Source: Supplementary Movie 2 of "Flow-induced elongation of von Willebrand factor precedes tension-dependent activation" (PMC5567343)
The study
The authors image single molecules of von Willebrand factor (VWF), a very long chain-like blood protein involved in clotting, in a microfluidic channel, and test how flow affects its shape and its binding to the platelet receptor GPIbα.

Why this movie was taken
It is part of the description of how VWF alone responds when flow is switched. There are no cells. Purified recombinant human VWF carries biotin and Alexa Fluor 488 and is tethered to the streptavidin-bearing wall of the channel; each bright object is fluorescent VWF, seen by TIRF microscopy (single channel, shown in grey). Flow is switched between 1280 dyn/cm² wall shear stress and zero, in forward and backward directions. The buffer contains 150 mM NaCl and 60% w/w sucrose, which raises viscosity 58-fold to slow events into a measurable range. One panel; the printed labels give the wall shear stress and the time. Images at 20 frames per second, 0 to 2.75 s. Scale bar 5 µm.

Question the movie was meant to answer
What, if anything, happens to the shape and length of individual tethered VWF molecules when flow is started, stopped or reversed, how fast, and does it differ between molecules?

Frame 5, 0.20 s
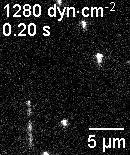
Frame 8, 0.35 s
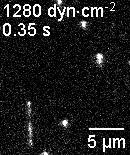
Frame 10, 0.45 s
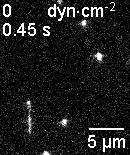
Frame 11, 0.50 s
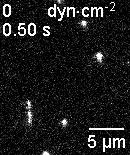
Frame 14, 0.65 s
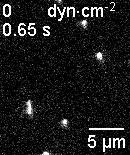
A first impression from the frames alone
The same weak segment opens in the chain in both flow directions and closes each time the chain recoils. Seen: a dim stretch is deepest about 2.3 µm from the anchor under forward flow (0.20-0.40 s). It lies at the same distance on the opposite side under reverse flow (1.45-1.65 s). It moves inward and fills in during both recoils. The mirror-image recurrence ties it to the chain rather than to the wall or illumination. Inference: one group of subunits may be more extensible than its neighbours, for example because domains open under tension or because a weak self-contact gives way. A patch with few dyes would also look like this, and the filling-in could be loss of resolution as the gap shortens. A soft site would mean tension does not open VWF uniformly, so A1 domains could become available at particular places first.

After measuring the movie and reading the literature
Same dim gap seen in both flow directions
One stretched clotting-protein molecule shows the same dim gap whichever way flow pulls it, so the gap belongs to the molecule, but whether it is a weak spot that opens under tension or just a fixed patch with less dye cannot be told from this movie.

The tests of the mechanism came out mixed, so I say that first: the movie does not show whether this gap is a soft segment. One test, gap width against steady tension in the same molecule, cannot be run, because both pulses are at 1280 dyn/cm².

The observation itself is real. In one long VWF molecule, a stretch about 0.7 µm wide drops to roughly a quarter of mean chain brightness. It lies 2.1-2.6 µm from the anchor in all five forward frames and 2.1-2.4 µm on the other side in all five reverse frames. The whole profile mirrors, at correlation 0.85 about a common anchor and 0.95 after alignment, against -0.07 end-reversed. The pattern therefore belongs to the molecule rather than to the wall or illumination.

A soft segment should lose length faster than its neighbours when flow stops. In a model with one scale for the rest of the chain, the gap/rest ratio had an interval including 1 in 4 of 8 recoil frames, below 1 in one and above 1 in three, all reverse. With three free segments, forward frames 11-13 gave 0.5-0.8, which favours softness, while reverse frame 35 gave 1.8, which opposes it; frames 36-38 were mostly not identifiable. Uniform shrinkage with fixed blur left the gap too dim in frames 12, 13 and 38; fitting the blur removed most of that but left an excess in frame 37. Much of the filling-in is what shortening and blur would give; a modest soft component is not excluded.

The likelier causes are ordinary. Dyes are sparse, 0.67 per monomer, though chance alone would give such a gap in only about 1% of chains at 11.6 dyes per µm and in none of 4,000 at 21.6. The authors read bright parts of stretched chains as compact and dim parts as extended. One dye cannot separate these.

Other molecules in Movies 1 and 3 are uneven too; one in Movie 1 keeps a bright far end in both directions, with weaker, two-frame evidence.

The gap is visible in Fig. 2a, and Supplementary Fig. 2 plots uneven profiles. The authors told reviewers that non-uniform intensity may have several causes. I found no discussion of the mirrored gap in the passages read. What remains is a quantified mirror pattern in one molecule; nothing follows about where A1 becomes available.

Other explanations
1. Soft segment that opens under tension and closes on recoil, about 15%. For: forward frames 11-13, ratios 0.5-0.8 with three free segments. Against: forward frame 10 about 1.0-1.2; frame 35 1.8-2.0; frame 12 gives 1.3 in the simpler model. The two recoils disagree. The deciding test, gap width against several steady tensions in this molecule, cannot be run: it is shown at 1280 dyn/cm² only. 2. Sparse labelling alone, about 25%. 3. Uneven compaction, alone or with sparse labelling, about 50%: contrast similar to Supplementary Fig. 2; overlaps with rival 1 if compaction depends on tension; needs a second uniform label. 4. Two concatemers joined by a thin link, about 8%: untested. 5. Wall, illumination or camera artefact, about 2%: opposed by the mirror image on opposite sides of the anchor.

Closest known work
PMC5567343 (opened): same data; uneven intensity plotted and bright regions called compact. Left as new: only that one molecule's profile mirrors between directions, with its quantification. PMC11242059 (passages opened): AFM nanodissection finds extra extensibility in C1-6 and A1-3; same theme of uneven extensibility, but domain scale, no flow and no fluorescence gap. PMC8060278 (abstract only): tension unfolds the module flanking A1; says nothing on uneven chain extension.

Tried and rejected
First affine fit was invalid (template extrapolated beyond the chain end); redone with zeroed ends. My first conclusion, that the gap shrinks in step with the chain, was withdrawn: only 4 of 8 recoil frames have an interval including 1 and a freer fit gave ratios below 1 in forward frames 11-13. Controls recovered simulated 0.5 and 1.0 at 0.43-0.56 and 0.96-1.03, but only with data made by the model, so they do not cover model error. Movie 3: the first-pulse GPIbα dip at y about 71 coincides with a shallow green low and is not kept in the next pulse; flow is one-way, so no mirror test. Movie 1 gap position against stress: two frames per pulse, too noisy. Gap-finder output after frame 15 forward and 42 reverse follows the chain edge and was not used. Coil intensity was not used because of saturation.

